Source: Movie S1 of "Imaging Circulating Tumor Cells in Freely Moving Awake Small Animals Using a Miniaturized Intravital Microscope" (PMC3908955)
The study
The authors mount a miniature fluorescence microscope on a dorsal skinfold window chamber on a mouse's back, to film circulating tumour cells in superficial skin blood vessels, and write MATLAB software to analyse the films.

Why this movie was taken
It is a first in vivo test of the system, in an anaesthetised mouse (strain not stated for this movie). FITC-dextran (green) was injected to label the blood plasma, then 1×10^6 4T1-GL mouse breast cancer cells, labelled with the green dye CFSE and also expressing eGFP-luciferase, were injected into the tail vein. Filming was during the first minutes after injection. Plasma and cells share one green channel. Left: raw image of a vessel about 150 µm wide. Right: output of the software, which marks vessel edges (apparently the red lines) and objects taken as cells by brightness, size and shape (apparently the green spots). Played at 4x speed; frame interval not stated; no clock or scale bar.

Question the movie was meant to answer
Can single tumour cells be seen and picked out by the software in a blood vessel, and how do they move?

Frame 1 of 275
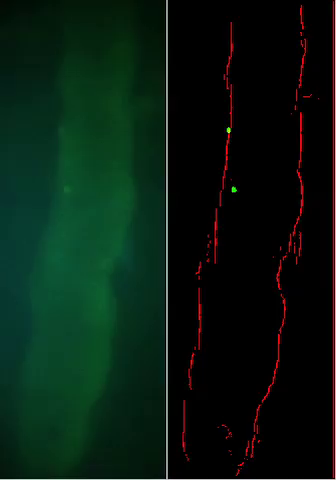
A superficial skin vessel is carrying blood in which the plasma is labelled and a few tumour cells should be travelling. FITC-dextran fills the lumen and stops at fairly distinct edges, so the endothelium is largely retaining the tracer. Red cells are unlabelled and unresolved here. The width, about 150 µm, and gently irregular outline would suit a venule, but flow direction and vessel type cannot be read from one frame.

Tail-vein-injected 4T1-GL cells must pass through the right heart and the lung capillaries before arterial blood can bring them to the skin. In other work, many injected tumour cells lodge in the lungs, so those arriving here are probably a surviving fraction. The experiment asks whether CFSE and eGFP make single cells stand out against labelled plasma, and whether they flow freely, slow near the wall or arrest.

Two candidate cells are present now, both on the same side of the vessel. One is a compact bright spot just inside the wall, roughly the size of a single tumour cell; the other, much fainter in the raw image, lies on the wall itself and is less certain. Blood flows more slowly near the wall, but only later frames can distinguish drifting, rolling and adhesion.

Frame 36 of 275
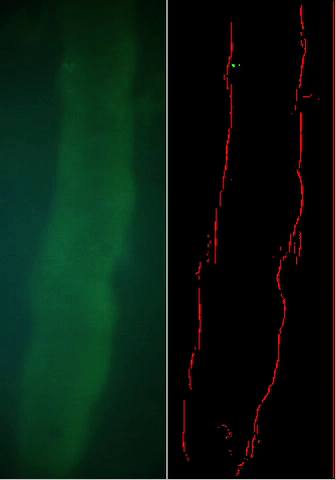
Blood is carrying both tumour cells the same way along the vessel, giving the flow direction at this wall. The faint object on the wall, uncertain before, travels too, so it is probably a circulating cell rather than a fixed bright patch of endothelium.

At first the cell just inside the lumen covers roughly three times the distance of the one at the wall and closes the gap. This fits laminar flow, in which drag from the endothelium slows the outermost layer; brief adhesive contacts could also hold the outer cell back, but neither cell arrests. Both then surge ahead over about three frames. Afterwards neither returns to its old pace: the outer cell travels more than twice as fast as before and the inner one about one and a half times. A shared surge points to a pulse in flow, or to missing frames. The outer cell also shifts several micrometres inward as the surge begins, and reaching a faster layer of plasma would explain why it gains more.

Now two small, faint spots sit side by side by the wall, so the inner cell has probably caught up. The software often marked only one object, so close or dim cells can be undercounted.

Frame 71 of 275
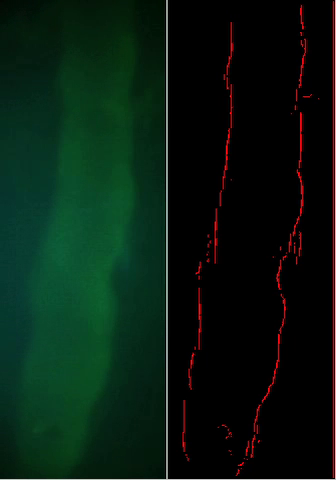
Flow clears the pair from this stretch while bringing in another probable tumour cell. The inner cell first overtakes the outer one and pulls ahead, so the two were neighbours for a moment rather than a bound pair. The trailing cell stays visible, though dimming, almost to the downstream edge of the field, so it probably leaves rather than sinking out of focus. Neither adhered firmly.

Before the last of them has gone, a faint spot enters from the upstream end, a little inside the same wall. It hurries over a few frames, then creeps, slower than the departing pair. A slow layer near the endothelium would explain this; light rolling contacts are possible, but nothing here shows them.

A still fainter spot, barely above the plasma signal, crosses the middle stretch at two to three times the newcomer's average pace, about a quarter to a third of the vessel's width inside the same edge. If it is a tumour cell, as seems likely, cells at a similar distance from the side wall move at different speeds, and their depth in the vessel probably matters.

The software marks neither newcomer, probably because CFSE and eGFP barely exceed the surrounding FITC-dextran. The tracer still fills the lumen with no obvious new leak.

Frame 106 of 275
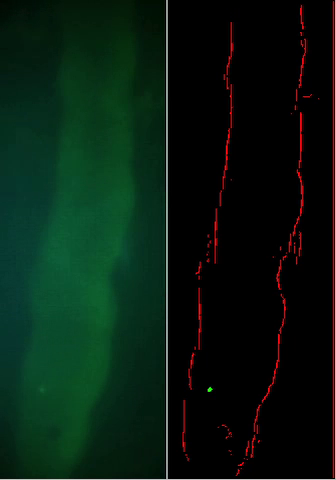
The newcomer creeps downstream alone, parallel to the wall, and is neither swept through nor arrested. It takes a longer first step, then covers ground in small, fairly regular ones, advancing only about half a vessel width overall. The frame interval is unstated, but at any ordinary playback rate that would be far slower than blood usually flows in venules this wide.

It lies roughly a quarter of the vessel's width inside the edge, so slow flow at the side wall explains this less well than I suggested earlier. Because the image is a projection, the cell could be close to the wall facing the microscope, slowed by drag there or by short-lived adhesive contacts. Sluggish flow under anaesthesia or in the window chamber is another possibility; without resolved red cells, this movie cannot separate them.

The software now picks the cell out, though the marked area fluctuates, so its label probably sits just above the surrounding FITC-dextran.

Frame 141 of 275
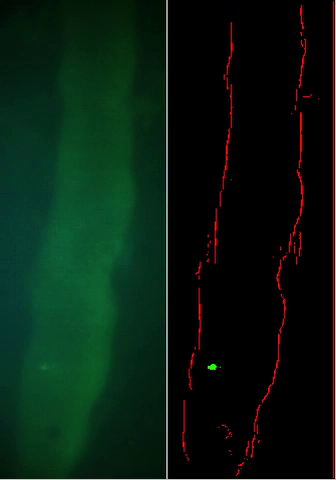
The tumour cell goes on creeping downstream without arresting, more slowly than before: it covers only about a quarter of the vessel's width, roughly 40 µm or two to three tumour-cell diameters. Its advance is small and steady until the last step, which is about twice as long. It keeps its distance from the side wall, so nothing suggests it is being drawn into faster midstream flow.

Slow travel without a visible stop fits a cell carried in sluggish plasma or held back near the endothelium facing the microscope. Weak, short-lived adhesive bonds could give similar motion, with the late quickening marking a release, but a small rise in flow would look the same. With no second cell alongside for comparison, these cannot be separated.

The cell also looks somewhat brighter and is marked over a larger area at the end. It has probably moved into better focus or turned, rather than gained CFSE or eGFP.

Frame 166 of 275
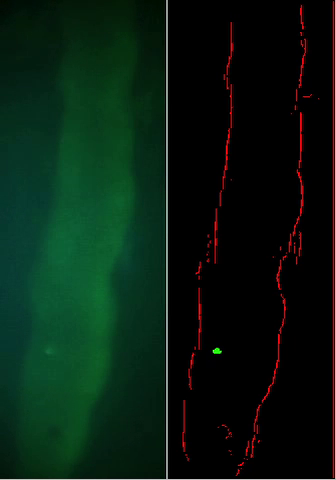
The tumour cell is still travelling downstream without a visible stop, but its brief quickening dies away. The first step is the longest; the cell then slows to roughly a third of that step, and the final step is slightly longer again. In all it advances about a fifth of the vessel's width, near 30 µm, following the curve of the wall at a constant distance. The vessel stays put, so this is transport of the cell, not tissue drift.

The quickening therefore did not mark a release into free flow. If playback runs at 25–30 frames per second, 4x speed implies just under 10 µm/s, as slow as or slower than leukocytes commonly roll in venules. Intermittent endothelial contact could produce this, but so could nearly stagnant plasma.

The cell dims for a few frames as it hurries, then regains its contrast over FITC-dextran and holds it once it is slow again. Motion smears a weak signal, so the short dip in marked area reports the quickening rather than any loss of CFSE or eGFP. Its steady brightness fits better focus than when it first entered.

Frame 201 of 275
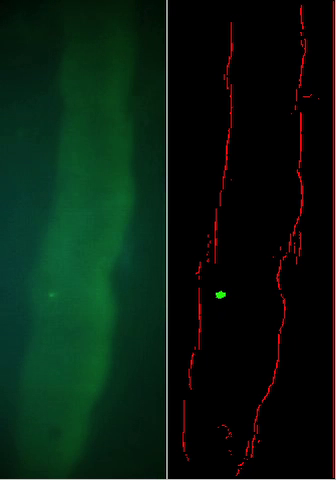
The tumour cell is carried downstream noticeably faster than before, and this time the speed holds. It covers about two-thirds of the vessel's width, roughly 100 µm, or about two and a half times its earlier advance per frame. Its steps vary only modestly, without a stop or a sudden jump.

The cell stays about a quarter of the vessel's width inside the same edge, so sideways movement into faster midstream plasma does not explain the change. A general rise in flow would, as would slightly greater clearance from the wall facing the microscope or weaker endothelial contact. With the same playback assumption it travels near 20 µm/s, within the range of leukocyte rolling but probably still well below normal venular blood flow. Steady progress gives no direct evidence of bonds forming and breaking.

The cell's spot dims as the faster travel begins, then becomes sharper and stays well marked toward the end. Because it brightens again without slowing, motion blur is not the whole explanation, and a change in focus is plausible.

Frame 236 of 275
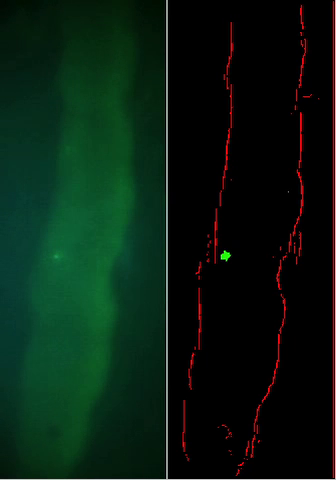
A second tumour cell joins this vessel from the side, so the vessel is collecting blood here, as a venule does. A bright spot appears in the tissue some 75 µm beyond the vessel's edge, farther downstream than the first cell. It moves quickly toward the wall along a curved path, slows sharply where it meets the lumen, then turns and travels downstream just inside the same wall, gathering speed. The turn fits a small tributary emptying into the vessel, though its own lumen is not resolved; a cell merely crossing at another depth would not be expected to bend into this flow. In simulations tumour cells linger and form bonds most often at branch points (PMC7928530); this cell slows at the junction but is swept on.

The first cell loses its faster pace without arresting, moving steadily at first, then at roughly half that speed or less, for about 70 µm in all. As it slows, the vessel wall bends toward it and its distance from the edge falls from about 40 to nearer 30 µm, so drag at the side wall could contribute. The newcomer's acceleration does not argue against a fall in main flow, because it is still entering the stream. The first cell's brightening suggests better focus, perhaps nearer the wall facing the microscope; no bonds are visible.

The software marks the second cell only intermittently, even outside the vessel.

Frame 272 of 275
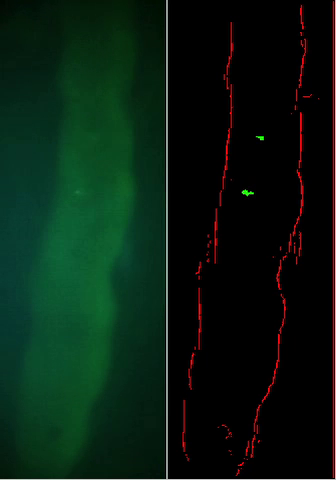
Cells in the same vessel now travel at very different speeds, and a brief surge carries them on together. The cell that joined from the side accelerates along its wall and fades from view. The slow cell, at first creeping, quickens more than fivefold for about eight frames; in those same frames another cell coming up from far upstream, nearer the midline, also moves almost twice as fast as it does afterwards. The shared timing points to a pulse in flow, or to missing frames, rather than one cell letting go. The slow cell also shifts inward by roughly 10–15 µm, which could add to its gain.

After the surge the central cell settles to a nearly constant pace, draws level and passes. Meanwhile the slow cell decelerates in shrinking steps almost to a halt, although it lies farther from the side wall than before. Steady passage of the faster cell argues against a fall in vessel flow, so this late slowing needs something local: a shift in depth toward the endothelium, or transient adhesion. Neither a bond nor firm arrest is shown.

With the same playback assumption the overtaking cell moves near 130 µm/s, so the plasma is not nearly stagnant now; yet venules in mouse muscle can carry blood at over 1 mm/s (PMC3102115). The software separates both cells, though their marked areas fluctuate.

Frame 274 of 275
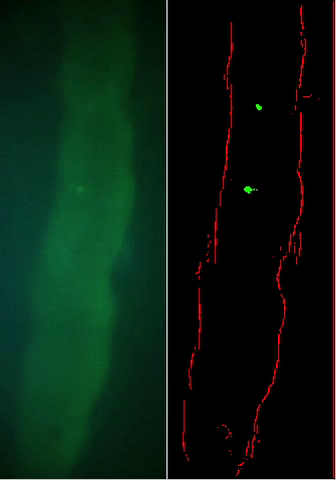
The slow tumour cell has not arrested: it stays almost in place for one step, then moves on by about 6 µm, less than half a cell diameter. The more central cell pulls farther ahead, covering about 65 µm, roughly ten times as far.

Both cells lengthen their last step together, the central one more than threefold. This is more likely uneven timing of the film than a change in flow or a bond letting go: the film repeats some frames, and cells tend to make long steps beside the repeats. Averaged over the last several frames, the central cell keeps its pace of about 20 µm per frame.

The slow cell's near-halt for one frame is therefore weak evidence for adhesion, but the large difference in speed does not depend on frame timing, because both cells are seen in the same frames. It fits the slow cell travelling close to the vessel wall facing the microscope, with or without transient endothelial adhesion.

FITC-dextran still fills the lumen, and the software separates both cells even though the central one is barely visible in the raw image.

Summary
Tumour cells travel with plasma through a superficial skin vessel. Endothelium largely retains FITC-dextran. No clock is shown; at an assumed 25–30 frames per second, 4x playback makes the film about 40 s long. Some frames are repeats, so single steps are unreliable.

At frames 1–36 two probable tumour cells move the same way along one wall; the inner one catches the outer, passes it by about 41, and both are gone by about 70. Another cell enters near frame 50 and covers roughly 550 µm by 274, on average near 15–20 µm/s. It creeps through 166, quickens to about 201, slows by 236, surges around 244–252 and nearly stalls by 272, but never arrests for long. From 201 a further cell arrives from outside the vessel's edge, slows at the wall, turns and joins the flow. This fits a tributary emptying into a venule. Around 266 a more central cell overtakes the slow one.

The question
The movie answers this partly. Single cell-sized spots are visible in the vessel and the software isolates them: two at frame 1, one at 166 and 236, two at 274. Detection is incomplete: the faint newcomer at 71 is unmarked, the cell joining from the side is marked only intermittently, and the neighbouring pair was often marked as one. Without an independent label or an uninjected control, identity and error rates cannot be checked.

Within the main lumen all tracked cells move downstream at unequal, changing speeds. Two surges are shared by two cells (about 19–22 and 244–252), suggesting pulses in flow or missing frames. Neither firm arrest nor extravasation is visible. Rolling cannot be separated from slow drift, and fast midstream cells may be missed.

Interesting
1. One cell slows while another passes at up to about tenfold its speed (254–274), although the slow cell lies farther from the side wall than at 236. Transient endothelial contact or travel near the wall facing the microscope could explain this. The difference is clear, its cause uncertain. Blocking selectins or integrins, with depth-resolved imaging and inert beads of similar size as controls, would test it.

2. A cell joins from the side, slows at the junction for about ten frames and is swept on (201–247). Simulations place tumour-cell adhesion most often at branch points (PMC7928530), but slow flow where two streams meet would look the same. I am confident of the path, not of the tributary, whose lumen is unresolved. A brighter plasma label, and counting pauses of cells and beads at many junctions, would test it.

3. A small dark patch, about 20 µm across, stays near the upstream end of the lumen throughout and becomes more distinct by about 141. It could be tissue above the vessel absorbing light, or an adherent unlabelled cell or small clot excluding plasma. I am fairly sure it is fixed, unsure what it is. Imaging before injection, then labelling platelets and leukocytes, would help distinguish these.

